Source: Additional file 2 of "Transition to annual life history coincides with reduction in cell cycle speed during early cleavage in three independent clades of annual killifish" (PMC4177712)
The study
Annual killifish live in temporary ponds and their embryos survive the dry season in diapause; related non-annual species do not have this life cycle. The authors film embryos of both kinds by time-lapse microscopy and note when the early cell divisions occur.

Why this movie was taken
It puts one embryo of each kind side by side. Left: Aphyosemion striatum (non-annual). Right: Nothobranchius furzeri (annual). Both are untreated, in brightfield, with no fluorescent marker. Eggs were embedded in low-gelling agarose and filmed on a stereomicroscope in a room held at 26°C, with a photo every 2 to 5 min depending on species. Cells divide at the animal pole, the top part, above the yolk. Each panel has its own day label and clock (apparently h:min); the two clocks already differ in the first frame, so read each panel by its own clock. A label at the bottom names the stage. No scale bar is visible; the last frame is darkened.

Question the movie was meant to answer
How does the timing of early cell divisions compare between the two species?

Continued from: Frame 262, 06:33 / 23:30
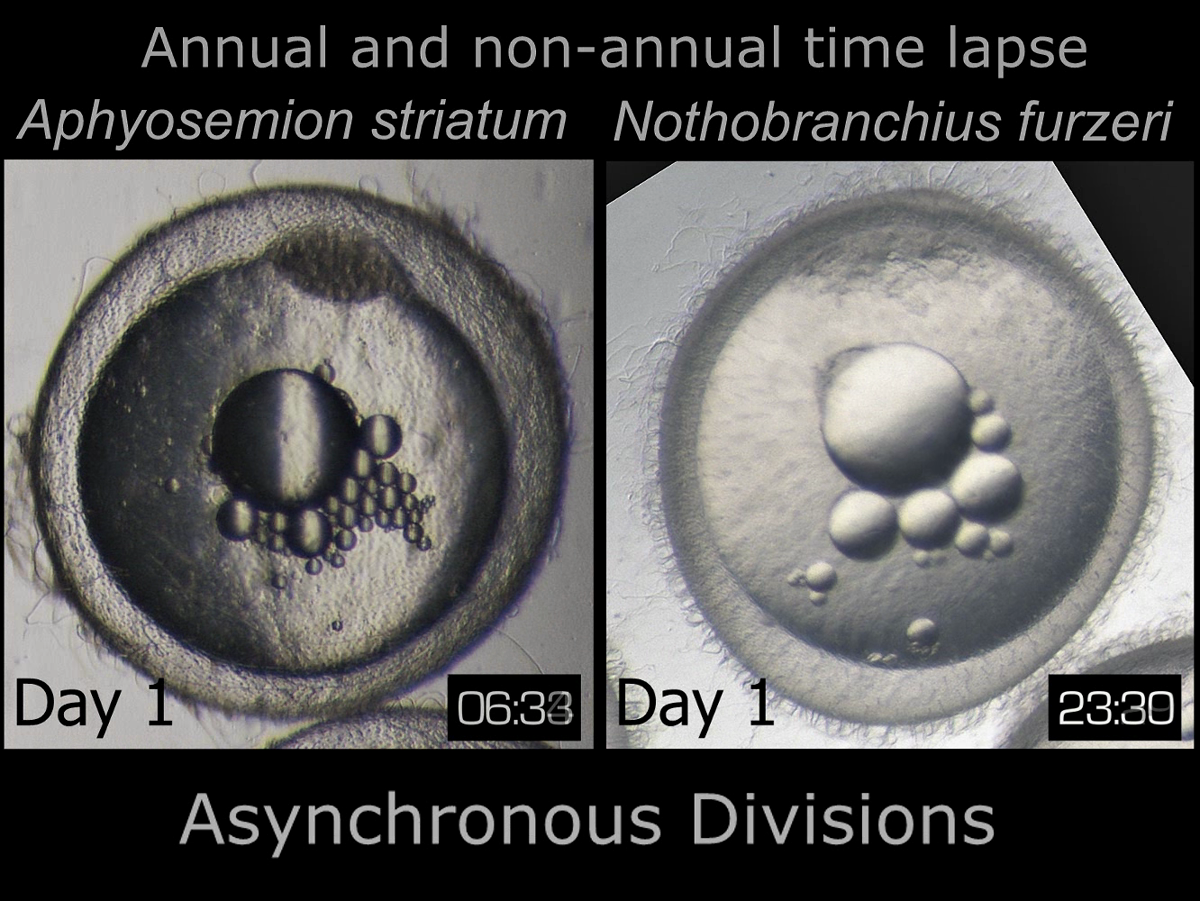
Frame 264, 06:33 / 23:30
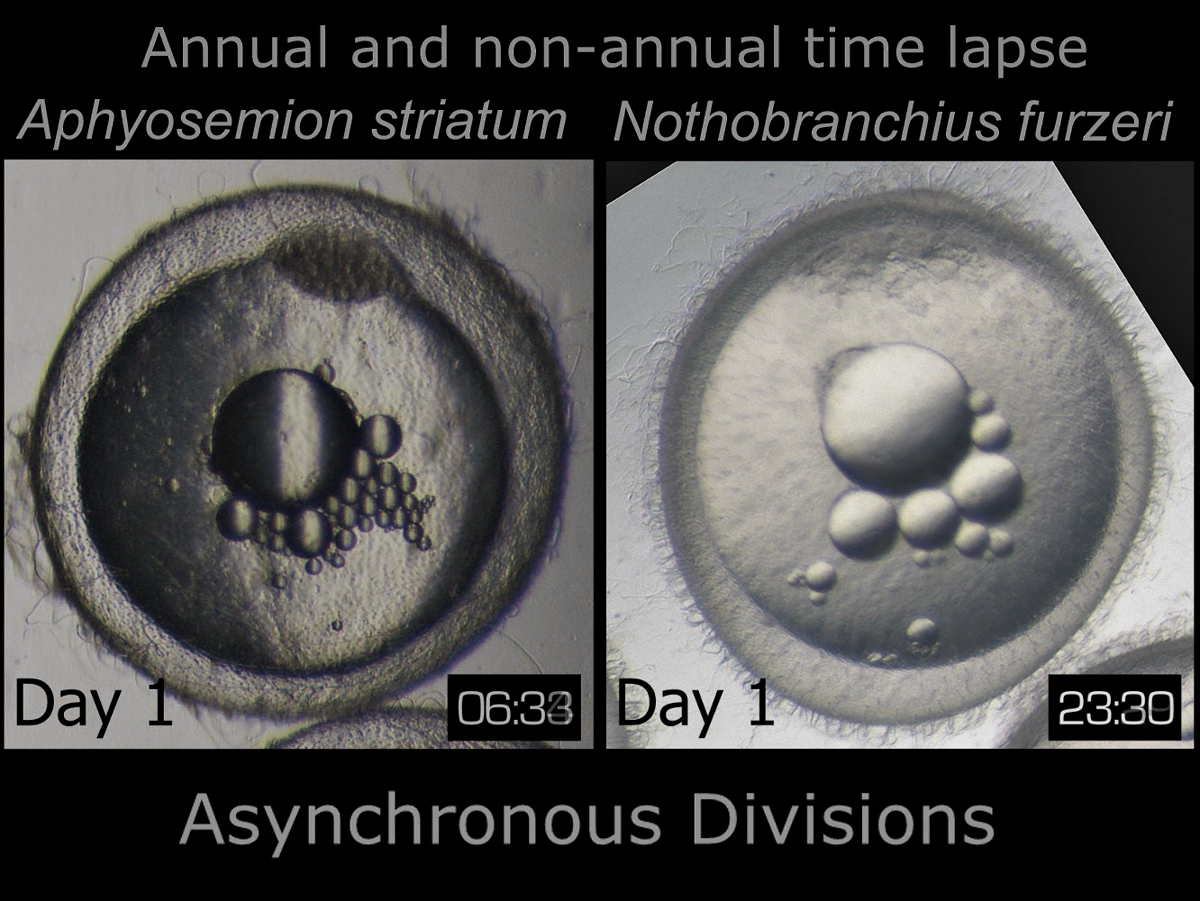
Neither embryo changes, because both clocks remain stopped while the closing fade deepens. The beaded Aphyosemion blastoderm, still bowed into its yolk, the low, finely grained Nothobranchius cap and all the lipid droplets keep their shapes and places. This held picture therefore gives no evidence that cleavage or the Aphyosemion contour rhythm has paused.

The conclusion stands: the annual embryo cleaved more slowly, by roughly two and a half times over its first rounds. With only one embryo per species shown, the movie cannot separate a species difference from variation between individuals.

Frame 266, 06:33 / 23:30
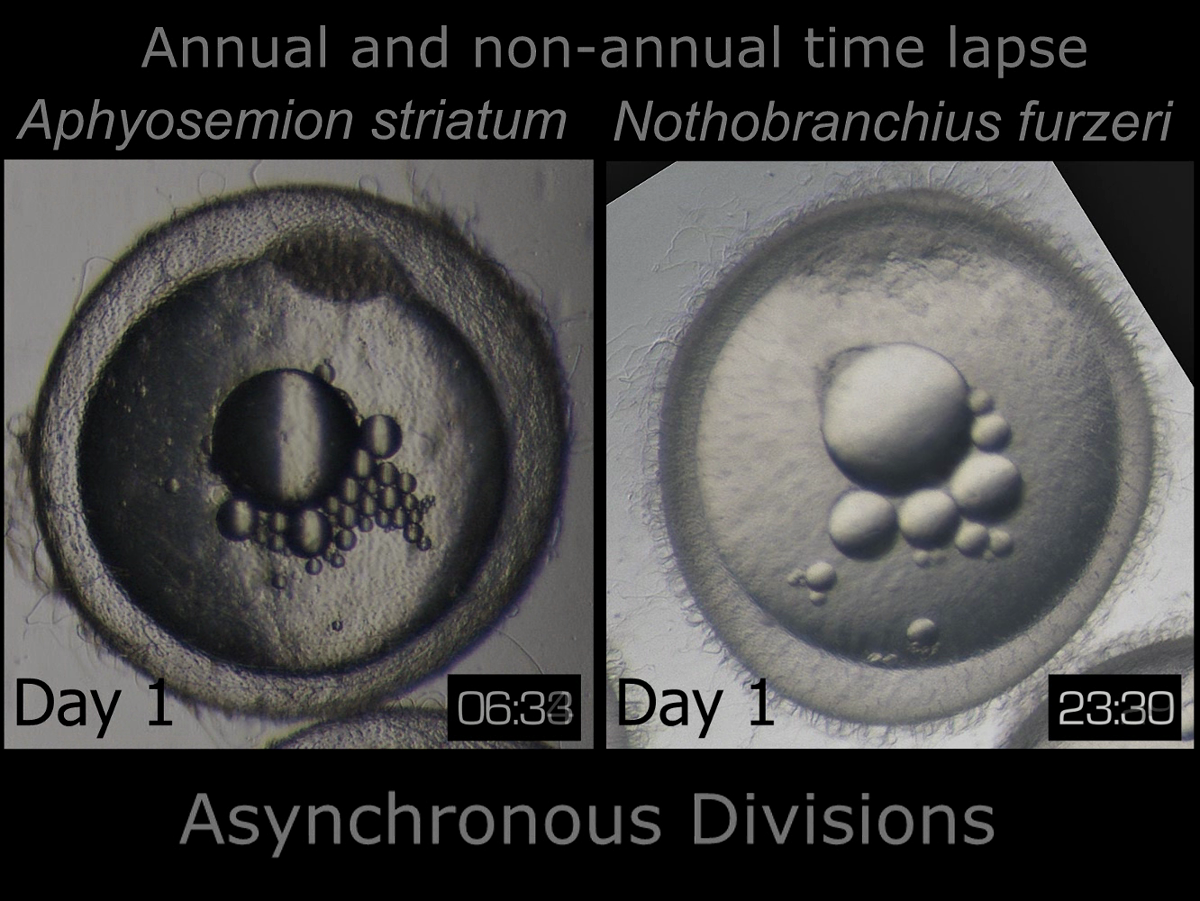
Neither embryo changes, because both clocks stay stopped while the picture darkens further. The Aphyosemion blastoderm remains a raised, beaded mound bowed into its yolk, the Nothobranchius blastoderm a low, finely grained cap, and every lipid droplet keeps its place. No developmental time passes, so this stillness says nothing about whether blastomeres are dividing or resting.

The reading is unchanged: maternal cytoplasm was cut into many cells in both embryos, and the interval between the first two cleavages was roughly two and a half times longer in the annual one. A slower cell-cycle oscillator is a plausible cause, but brightfield does not show it. The movie also cannot show whether slow cleavage is linked to the later capacity for diapause, because it ends on day 1 and follows one embryo of each species.

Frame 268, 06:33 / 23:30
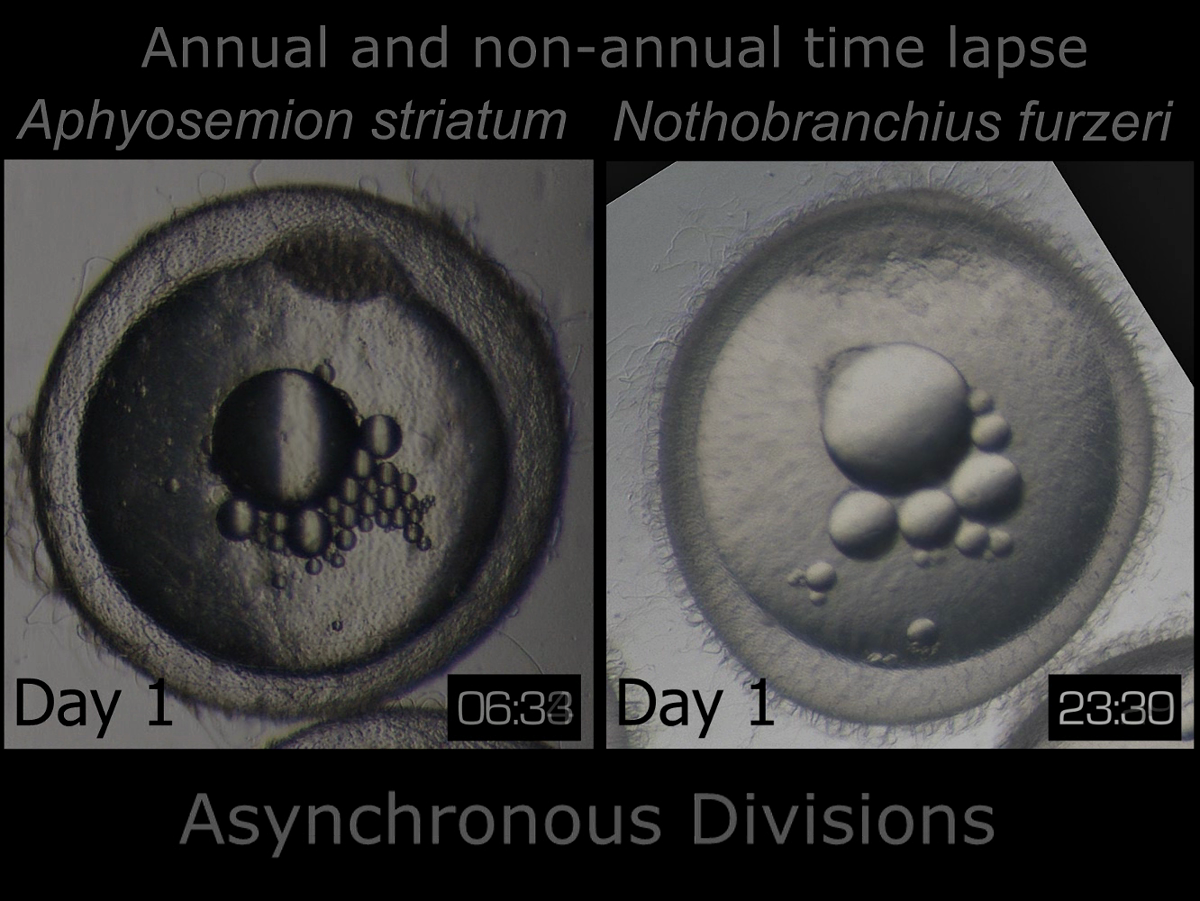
Neither embryo changes, because both clocks remain stopped and only the closing fade advances. The Aphyosemion blastoderm is still a raised, beaded mound and the Nothobranchius blastoderm a low, finely grained cap, with every lipid droplet in place. Since no developmental time passes, this says nothing about whether blastomeres are dividing or resting.

One caution belongs with the roughly two-and-a-half-fold slower cycle in the annual embryo. The second Nothobranchius furrow was never seen directly; its time is inferred from the cap shortening at 05:04–05:24. The next round, with its open groove at 06:39–06:54, gives a similar ratio. The direction of the difference is secure for these two embryos, but the exact ratio is not. A slower maternal cell-cycle oscillator remains a plausible but untested cause.

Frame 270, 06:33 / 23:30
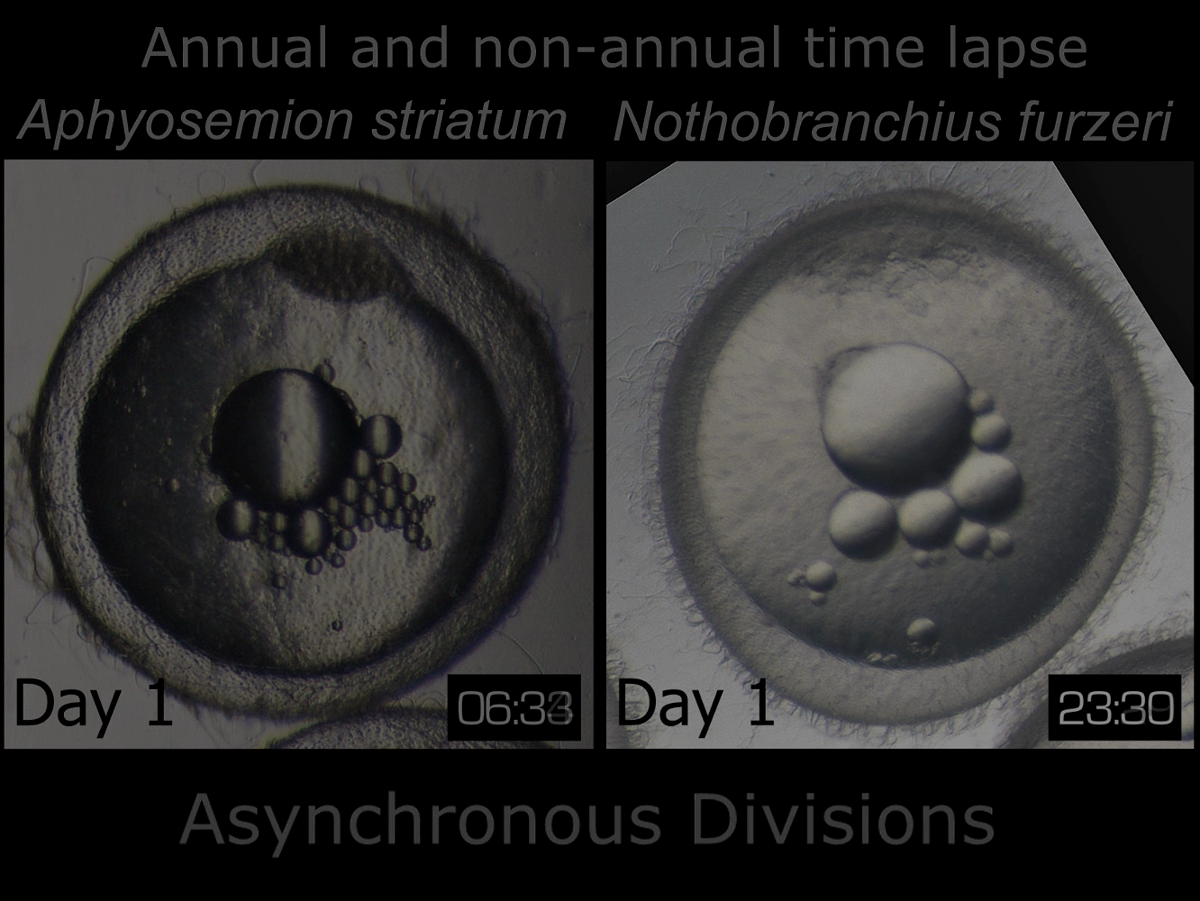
Neither embryo advances, because both clocks stay stopped and only the closing fade deepens. The Aphyosemion blastoderm remains a raised, beaded mound and the Nothobranchius blastoderm a low, finely grained cap, with the lipid droplets of both yolks in place, so this held image cannot show whether blastomeres are dividing or resting.

The timing reading is unchanged: Aphyosemion took about 50 minutes between its first two cleavages and Nothobranchius probably about two hours, so the annual embryo was the slower of these two. A slower maternal cell-cycle oscillator would explain this, but the movie does not test that cause.

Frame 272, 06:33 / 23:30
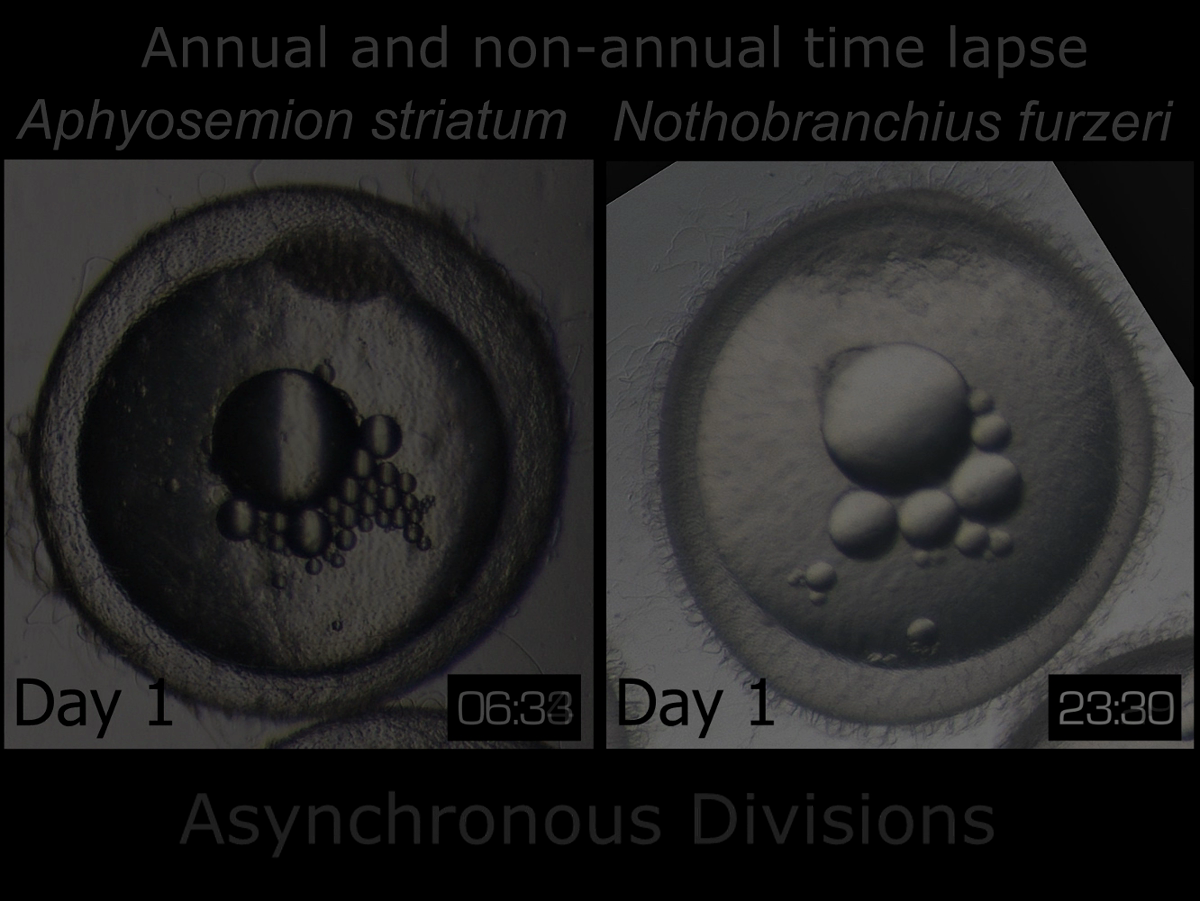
Neither embryo changes, because both clocks stay stopped and only the closing fade deepens. The Aphyosemion blastoderm remains a raised, beaded mound bowed into its yolk and the Nothobranchius blastoderm a low, finely grained cap, with the lipid droplets in both yolks unmoved. No developmental time passes, so the stillness does not show whether blastomeres are dividing or resting.

The conclusion is unchanged: of these two embryos, the annual one took about two hours between its first two cleavages and the non-annual one under an hour. Slower cycling of the maternal cell-cycle machinery would explain this, but the movie does not test that cause or show when cells lose synchrony.

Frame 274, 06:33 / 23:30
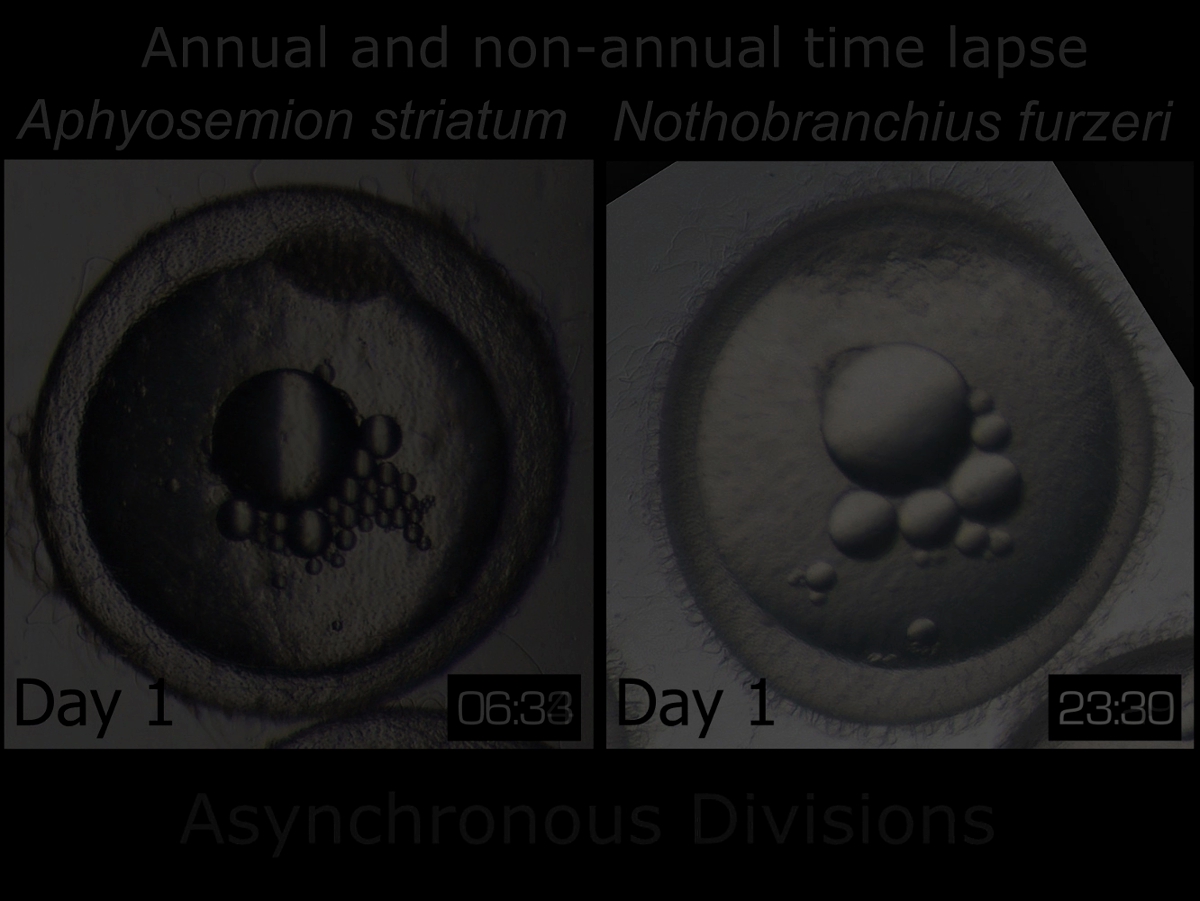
Neither embryo changes, because both clocks remain stopped and only the closing fade deepens. The Aphyosemion blastoderm is still a raised, beaded mound bowed into its yolk, the Nothobranchius blastoderm is still a low, finely grained cap, and the lipid droplets in both yolks keep their places. With no developmental time passing, this held image cannot show whether blastomeres are dividing or resting.

The reading stands: the annual embryo was the slower of these two, with probably about two hours between its first two cleavages against under an hour in the non-annual one. The second annual furrow was hidden from the side, but later shape changes, spaced about 100 minutes apart in Nothobranchius and 40 in Aphyosemion, independently support both the direction and the approximate size of the difference. A slower maternal cell-cycle oscillator remains a plausible, untested cause.

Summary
In both killifish, cleavage partitions a small cap of maternal cytoplasm above an undivided yolk, without visible growth. Aphyosemion is one cell at 00:42, has two blastomeres by 00:57 and passes through second and third cleavage from about 01:36 and 02:14. Nothobranchius is one cell at 02:29 and has two by 03:14–03:19. Its cap shortens at 05:04–05:24, probably second cleavage with a furrow hidden from the side, and a groove splits it into two tiers at 06:39–06:54, probably the third.

The Aphyosemion cap alternates between lobed or domed and smooth, low forms while its yolk rounds and tapers, nine times in the film and mostly about every 40 minutes. This suggests cortical tension that varies with the cell cycle. Nothobranchius instead passes from a steep cobble to a lasting low, fine-grained cap at about 18:24–20:54. The film stops at 06:33 and 23:30, before clear epiboly. Other animal embryos use maternal cyclin–Cdk1 oscillators to pace such divisions; here that mechanism is inferred.

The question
The annual embryo clearly cleaves more slowly. First cleavage appears at about 00:49 in Aphyosemion and 03:14 in Nothobranchius, although we do not know that the clocks start at fertilisation. The following intervals avoid that problem. First to second cleavage takes about 50 minutes against about two hours, second to third about 40 against 100 minutes, and later shape changes keep roughly those periods, less clearly in Nothobranchius. The annual cycle is therefore about two and a half times longer. The ratio is approximate because its second furrow was inferred from shape. The shared stage labels fit the Nothobranchius events; by visible rounds they run ahead of Aphyosemion from about the sixteen-cell label. Individual later mitoses and the onset of asynchrony are unresolved. One embryo per species cannot establish a general annual/non-annual difference.

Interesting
1. The Aphyosemion rhythm continues long after the label announces asynchrony, with domes at about 04:54–05:02, 05:44 and 06:27, and its last intervals (43–46 minutes) may be slightly longer. Most cells may still divide nearly together, or the yolk cortex may contract on its own cycle, as amphibian eggs do (PMC5636809). The rhythm is secure in this embryo; its cause and the slowing are tentative. Labelled nuclei and myosin, with Cdk1 or myosin inhibition, would separate these.

2. The Nothobranchius blastoderm settles into a low cap and stays flat through 23:30, while Aphyosemion ends domed. Stronger adhesion or an expanding surface epithelium that lowers surface tension, as in zebrafish (PMC5364273), could flatten it. The flattening is fairly secure; a species difference is not, because stages may not match. Cell counts, cadherin and actin imaging and tension measurements in several embryos would help.

3. Lipid droplets gather beside the largest droplet in Aphyosemion (00:42 to 05:52), and some small Nothobranchius droplets disappear, probably by coalescence. In Nothobranchius they also jump when the egg shifts at 12:09 and then drift back, which favours buoyancy, though cytoplasmic flow could contribute. Gathering is clear, its cause uncertain; lipid-labelled 3D imaging with eggs in different orientations would test buoyancy.

